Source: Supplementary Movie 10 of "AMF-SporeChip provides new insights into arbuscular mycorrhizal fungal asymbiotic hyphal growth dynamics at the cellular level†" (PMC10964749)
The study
The authors trap spores of arbuscular mycorrhizal fungi in a transparent PDMS microfluidic device filled with liquid medium, without a host plant, and film germination and the growth of the hyphae. The zone where hyphae are observed is a channel about 10 µm high, which keeps them nearly in one plane, and contains an array of micron-sized obstacles standing in for physical obstacles in soil.

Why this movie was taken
It is an example of a hypha of Rhizophagus irregularis MUCL 41833 growing near an obstacle of the "restricted open-box" shape, a box with a narrowed opening. Single-panel phase contrast, no dye or fluorescent marker; in this paper hyphae filled with cytoplasm look phase-bright and hyphae without it look phase-dark. The spore is at the left, and its hypha is already out in the first frame. One image every 15 min for 45 h 45 min; the clock is hh:mm:ss. Scale bar 100 µm.

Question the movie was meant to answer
How do the hypha and its contents behave over time in a space containing obstacles?

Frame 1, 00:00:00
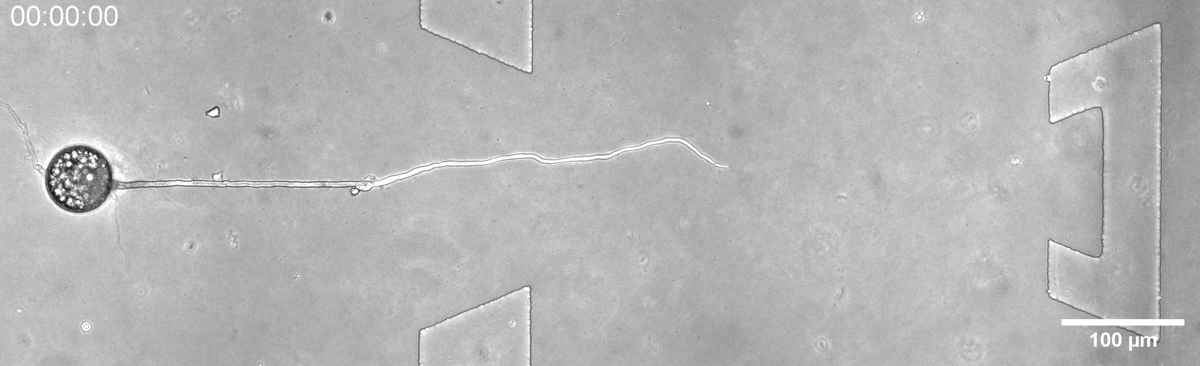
This is a single *Rhizophagus irregularis* spore living on its own reserves. The fungus is an obligate symbiont that takes sugars and fatty acids from a host root; without one, it must build hyphae from stored lipid and glycogen. The large refractile bodies packed into this roughly 55 µm spore are probably lipid droplets. Its hyphae are normally coenocytic: nuclei, organelles and lipid share a largely undivided cytoplasm that streams along the tube, while vesicles delivered to the tip build new wall and membrane. In other work, germlings without a host eventually stop growing, withdraw cytoplasm and seal off emptied stretches with septa. The experiment asks how growth and contents behave when the path holds obstacles.

The fungus has already germinated. A straight, dark-walled tube about 200 µm long leaves the spore, probably the old subtending hypha, through which this species commonly germinates. Beyond its end, a thinner, wavy, phase-bright hypha runs a further 300 µm or so, so cytoplasm fills it nearly to the tip. It has passed between two obstacles without touching them, and its tip lies about 270 µm short of the open box. The faint threads beside the spore may be empty older hyphae; one frame cannot show whether anything is growing or streaming.

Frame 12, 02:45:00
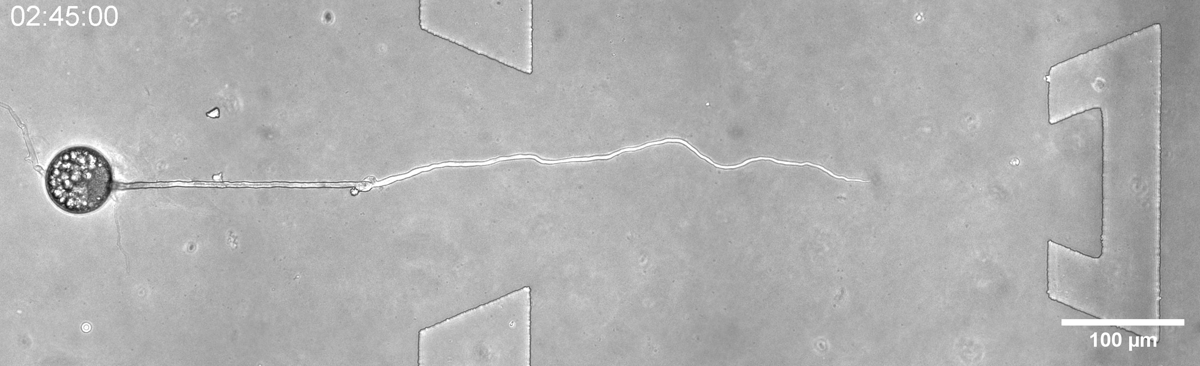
The hypha is actively extending, lengthening by about 115–120 µm in 2 h 45 min. It covers roughly 30 µm/h at first, then nearer 45–50 µm/h. Bends laid down earlier keep their shape and place, so new length is added only at the apex, where wall is still soft; behind it the wall stiffens and records the path. The tip curves one way, then the other, leaving a new wave with no obstacle touched. The waviness therefore needs no contact, and probably reflects small shifts in where vesicles deliver wall material, or steering against the channel floor and roof.

The new length is phase-bright almost to the tip, so cytoplasm follows the apex closely. Droplets in the spore have rearranged, leaving a grainier patch, which fits moving, probably mobilised reserves, though their use cannot be measured here. No branch has formed: the fungus is investing in one leading tip, now about 150 µm from the open box.

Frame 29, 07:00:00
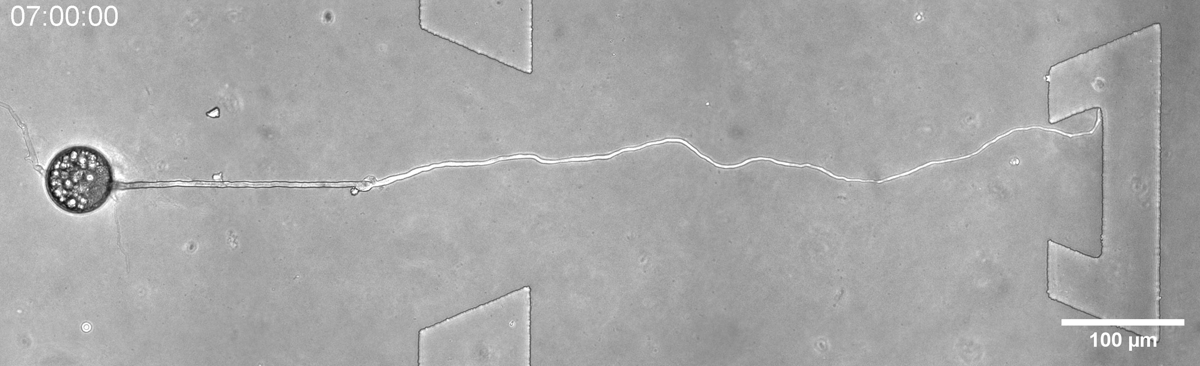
The hypha enters the box, jams its apex into an inside corner and then buckles behind it. From 02:45 to 06:00 the tip advances about 200 µm, at roughly 55–70 µm/h, so the lone germling was still accelerating on stored reserves. The tip curves toward the upper jaw before any visible contact, passes just beneath its lip around 05:30 and runs along the inside of the jaw almost straight to the corner by 06:00.

The hypha does not stop at once. While its apex stays in the corner, the stretch inside the box lengthens by about 13 µm by 06:30 and bows roughly 10 µm away from the jaw, which creates the sharp bend beside the back wall. A pinned apex that still adds wall probably pushes its own shaft sideways, so the young, slender hypha yields before the PDMS does.

From 06:30 to 07:00 it gains no measurable length, and no branch appears. The corner probably blocks the apex mechanically, though an intrinsic pause is possible. Cytoplasm still fills the hypha into the corner.

Droplets keep shifting in the spore without clear depletion, and the threads beside it remain unchanged, supporting the idea that they are inactive older hyphae.

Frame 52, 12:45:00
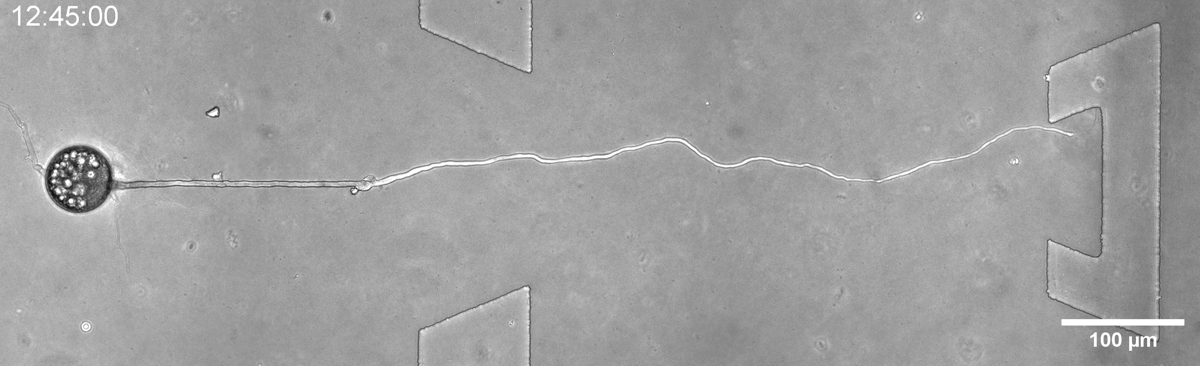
The hypha does not escape the corner; after nearly four hours jammed there, it pulls its cytoplasm back from the blocked tip. Bright contents fill the corner segment until about 09:45. They then leave within about an hour, and by 10:45 they end short of the back wall, roughly 30 µm behind the old apex along the path, where they hold through 12:45. A faint, thin-lined tube persists along the emptied course. The wall therefore stays in place, and the cytoplasm has withdrawn rather than the hypha shrinking or drifting out of focus.

The delay between arrest and withdrawal suggests that the germling kept a stalled apex supplied before giving it up. The orderly retreat and clean stop, with the rest of the hypha still phase-bright, argue against a burst apex. In other work, AM fungi withdraw protoplasm and isolate emptied tubes with retention septa (PMC12712441); a septum may explain the stable end here, but none is resolved.

No branch has yet replaced the lost apex. Spore droplets keep shifting without clear depletion, so exhausted reserves are not the obvious cause.

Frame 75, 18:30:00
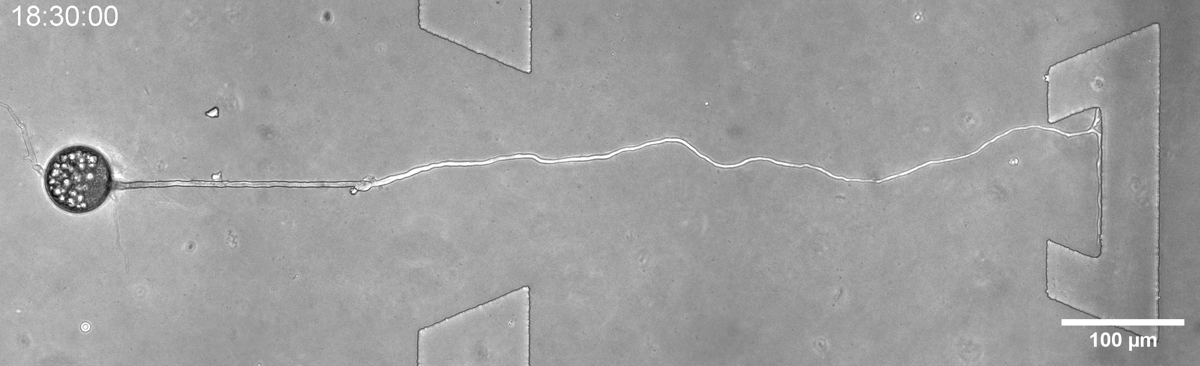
The germling refills its blocked tip and then grows a branch away from it. From 13:00 the contents creep back along the old course at about 15 µm/h, reach the bend near 14:00 and fill the corner again by about 15:15. The faint tube was already visible ahead of them, so this is probably refilling of the old tube, and the withdrawal was reversible. In other work, AM fungi can repopulate emptied hyphae after removing a septum (PMC12712441); whether one existed here is unresolved. The old apex itself does not resume growth.

At 15:45, about half an hour later, a side branch emerges from the bend, some 15–20 µm behind the blocked apex. It meets the back wall by 16:00 and follows it away from the corner, reaching about 90 µm by 18:30, roughly 15 µm short of the opposite inside corner. Its pace, near 35 µm/h, is only a little over half that of the earlier tip. Returning cytoplasm and turgor probably drive this outgrowth, and the wall probably guides it, as *Neurospora* hyphae follow walls they meet at shallow angles (PMC6613077).

Spore droplets shift without clear depletion.

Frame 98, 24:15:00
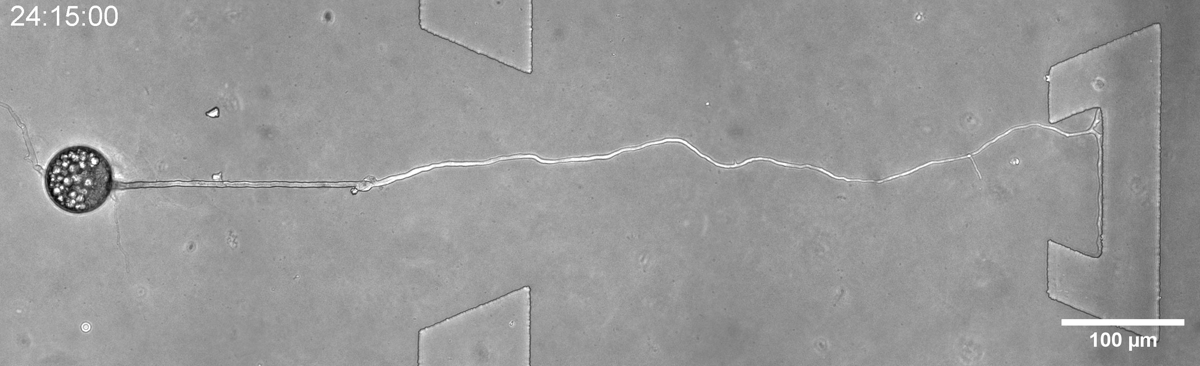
The wall-following hypha rounds the second corner, stops just inside the opening and is already being emptied when the germling branches outside the box. It pauses from 18:30 to 19:15 about 15 µm before the corner, then grows again, turns it by 20:15 and runs along the inside of the lower jaw at about 30 µm/h. By 21:30 it has followed the jaw for about 40 µm and halts some 5 µm short of its lip. A corner therefore does not always block a tip, and this last halt, beside open space, is probably intrinsic rather than mechanical.

From 22:00 the bright contents retreat from that tip and are back at the corner by 23:15, leaving a faint tube along the jaw. On the trunk, a bright bead appears at about 23:00–23:30 some 60 µm outside the opening, and a lateral branch projects from it at 23:45. It reaches about 20 µm by 24:15. Withdrawal thus comes before branching, which fits returning cytoplasm and vesicles feeding a new apex upstream, though a spontaneous branch would look the same. An older, stiffened wall can evidently be softened again to let a new apex out.

The trunk stays phase-bright and the spore shows no clear depletion.

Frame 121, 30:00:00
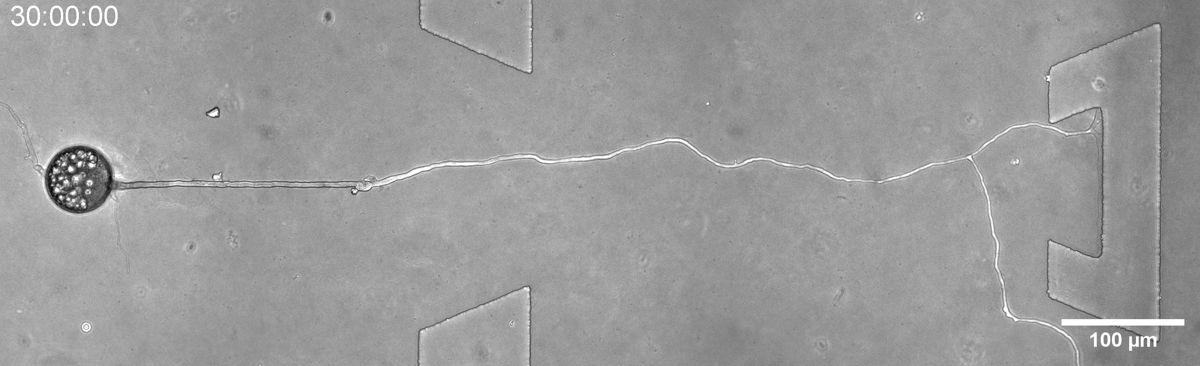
The germling moves its investment out of the box: the new branch becomes the leading hypha while the wall-following hypha continues to empty. The branch starts at about 30–35 µm/h and speeds up to 50–60 µm/h after 25:00. It slows sharply between 26:30 and 27:15, when a small swelling forms at its apex some 35 µm from the lower jaw. It then turns, resumes at roughly 55–70 µm/h, passes outside the jaw and leaves the view by about 28:30 with at least 210 µm behind it. No contact is visible at the turn, so the apex probably paused and reset its own direction, although unseen contact with floor or roof is possible.

In the box, the retreat already under way goes on in steps. The contents pause near 75 µm from the bend until about 25:30, break into bright beads and fall back to about 15 µm by 27:15, then reach the bend by 29:00, and the first-corner segment dims by 30:00. The main emptying overlaps the branch's fast phase, so cytoplasm from the dead end may help to feed it. The branch gained about twice the roughly 100 µm emptied, so trunk and spore probably contribute too, though vacuoles could fill volume. The spore shows no clear depletion.

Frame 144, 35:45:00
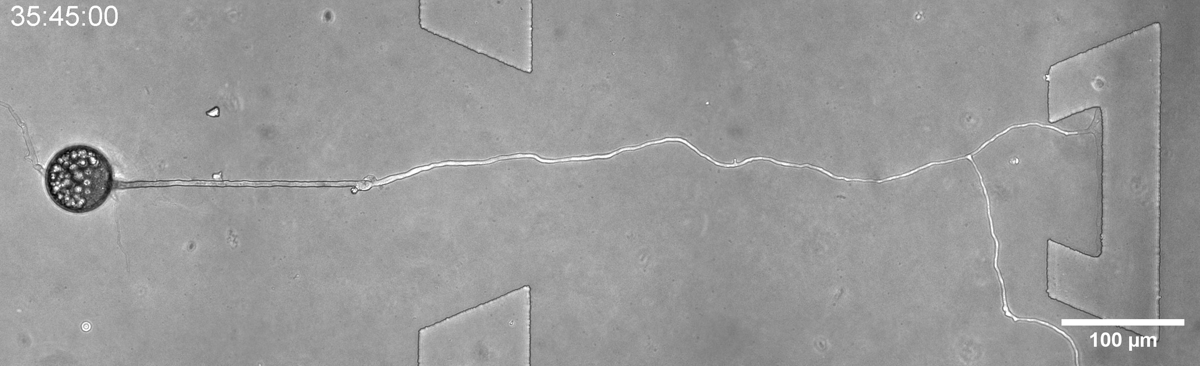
The germling holds its new layout: the escaped branch and trunk stay filled while the dead end in the box loses a little more. Between 30:00 and 31:00 the bright contents retreat roughly another 10–15 µm, from near the back-wall bend to just short of it, then stay there through 35:45. Faint wall traces persist beyond, as expected of an emptied tube. The contents also stopped short of the back wall after the first withdrawal, so a septum or local plug may hold them here, but none is resolved and the earlier refilling shows that such a stop can be reversible.

No new branch appears in view. The branch remains phase-bright to where it leaves the field, consistent with cytoplasm still supplying its unseen apex, though whether that apex is growing cannot be judged.

Spore droplets keep shifting, while the grainy zone beside the subtending hypha persists. The spore interior therefore remains dynamic, without clear depletion.

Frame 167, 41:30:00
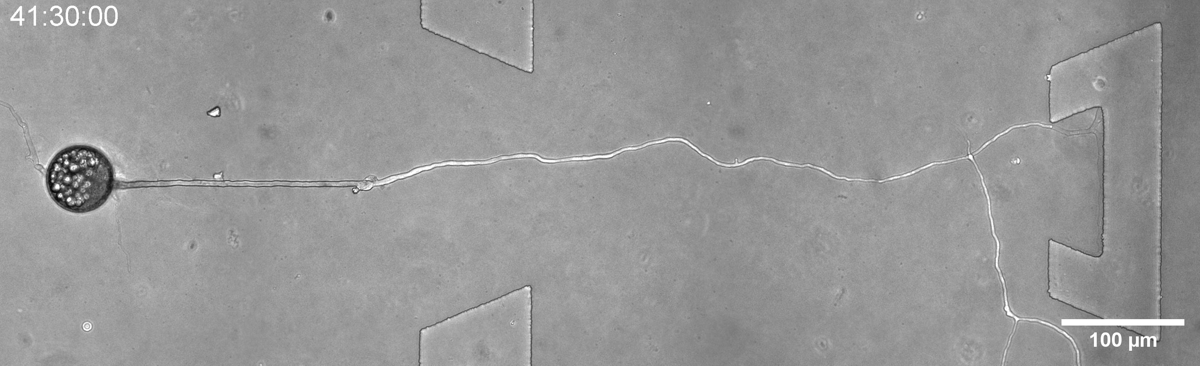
The germling opens two new growth points outside the box, then abandons one of them while drawing more cytoplasm out of the dead end. At about 37:00 a branch emerges from the junction of trunk and escaped branch, on the opposite side. It grows at 25–30 µm/h to about 35 µm and stops by 38:30 in open medium, with no obstacle visible at its tip. Near 37:45–38:00 a second branch starts from the swelling where the escaped branch had turned, speeds up to roughly 35 µm/h and leaves the view by 39:30. Both arise where polarity had been set up before, so such wall sites may stay primed for a new apex.

Between 39:30 and 40:30 contents withdraw from two tubes at once. The junction branch empties back to a filled base about 15 µm long, leaving a faint tube, and the contents in the box retreat about 30 µm to the jaw lip. Withdrawal from the junction branch shows that an obstacle is not required. The two retreats begin as the swelling branch is advancing, which fits recycling of cytoplasm into the surviving apices, but timing cannot prove it.

The trunk stays phase-bright. Spore droplets shift without clear depletion, and the germling shows no general shutdown.

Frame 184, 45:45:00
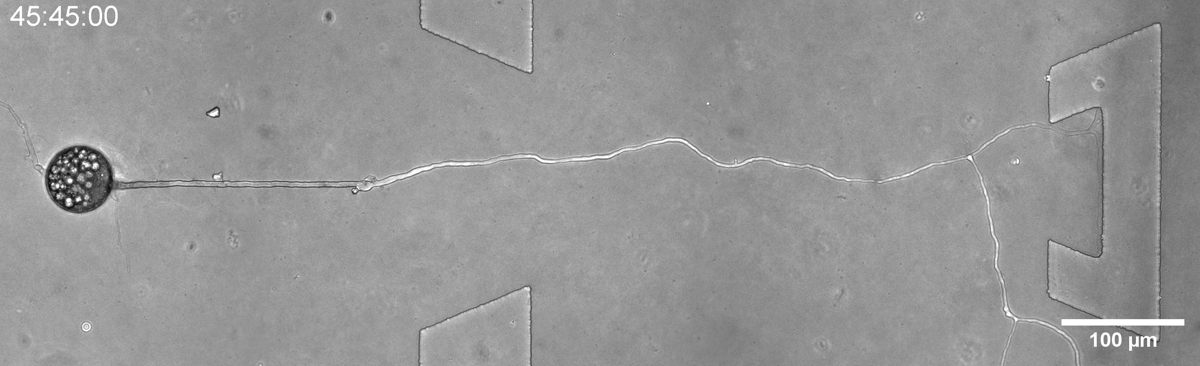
The germling finishes abandoning two dead ends, and its cytoplasm withdraws from the box altogether. The filled base of the junction branch empties between 41:45 and 42:30, leaving only a faint tube, so that branch lasted about five hours from outgrowth to complete withdrawal. In the box, bright contents hold at the jaw lip until about 43:45, then by 44:15 end roughly 15 µm outside the opening, becoming patchy behind that point, with only faint wall traces beyond. This stop-and-go withdrawal argues against any earlier stopping point being a lasting seal. Cytoplasm was probably pulled back toward the junction in steps, though no streaming or septum is resolved.

The branch from the swelling keeps its contents as far as it can be seen, and the trunk and escaped branch remain phase-bright. The germling thus keeps the hyphae that lead into open space and empties the ones that stopped growing. Whether the unseen tips are still extending cannot be judged.

Spore droplets keep rearranging, some probably clustering or fusing, without clear depletion. In this germling, arrested tips led to local withdrawal and rebranching rather than general shutdown.

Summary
A germinated *R. irregularis* spore, without a host, builds hypha from stored reserves, adding wall at the apex while cytoplasm follows. From 00:00 its single tip accelerated from about 30 to 55–70 µm/h, entered the box around 05:30 and jammed in an inside corner by 06:00; its shaft buckled as extension continued to 06:30. Contents withdrew from that corner (09:45–10:45), crept back from 13:00 and refilled it by 15:15. A side branch left the bend at 15:45, followed the back wall, rounded the opposite corner by 20:15 and stopped just inside the opening at about 21:30. Its contents began to withdraw at 22:00, before an escape branch emerged outside the box at 23:45 and left the view by about 28:30. Two more branches followed: one from the junction (37:00), which stopped and emptied, and one from a swelling on the escape branch (about 38:00), which left the view by 39:30. By 44:15 cytoplasm had left the box. The trunk stayed filled and the spore showed no clear depletion.

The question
The movie answers it clearly for this hypha, partly in general. One corner arrested the tip (06:30), but a later tip turned the opposite corner (20:15) and halted near open space (21:30), so not every halt was mechanical. The hypha followed walls, never grew back out through the opening, and was replaced by a branch from older hypha outside (23:45). Its contents were mobile and reversible: they left the first corner, returned, then withdrew stepwise from the dead end (22:00–44:15). The junction branch also emptied in open medium (39:30–42:30), and in a companion movie of the same strain a hypha away from the box-shaped obstacle withdraws and then branches behind. Obstacles therefore are not required for withdrawal, and one hypha cannot prove that the box caused the branching. Frames 15 min apart cannot resolve streaming or septa.

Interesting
First, the emptied corner segment refilled along its visible old tube at about 15 µm/h, then branched from the bend about half an hour later. Withdrawal may be a reversible pause before a tip is abandoned; other work describes AM fungi repopulating emptied hyphae after removing septa (PMC12712441). Fairly sure of refilling, unsure about septa. Test with wall and septum stains, a lipid or nuclear dye, and faster imaging.

Second, contents began leaving the second stopped tip nearly two hours before the escape branch emerged, and the main emptying overlapped the branch's fast phase. Returning cytoplasm may help to start a new apex upstream, which then draws more. The order is clear, the causation uncertain; the withdrawals at 39:30–40:30 followed the start of branching instead. Test by laser-ablating the young branch, tracking labelled organelles, and comparing many hyphae in open and boxed channels.

Third, both late branches arose at earlier growth sites: the junction, and the swelling where the escape branch had slowed and turned. Such sites may keep polarity or vesicle-delivery machinery that primes a later apex. Low confidence from two sites. Test by scoring branch positions against earlier turns and junctions, and imaging apical vesicles there with a membrane dye such as FM4-64.

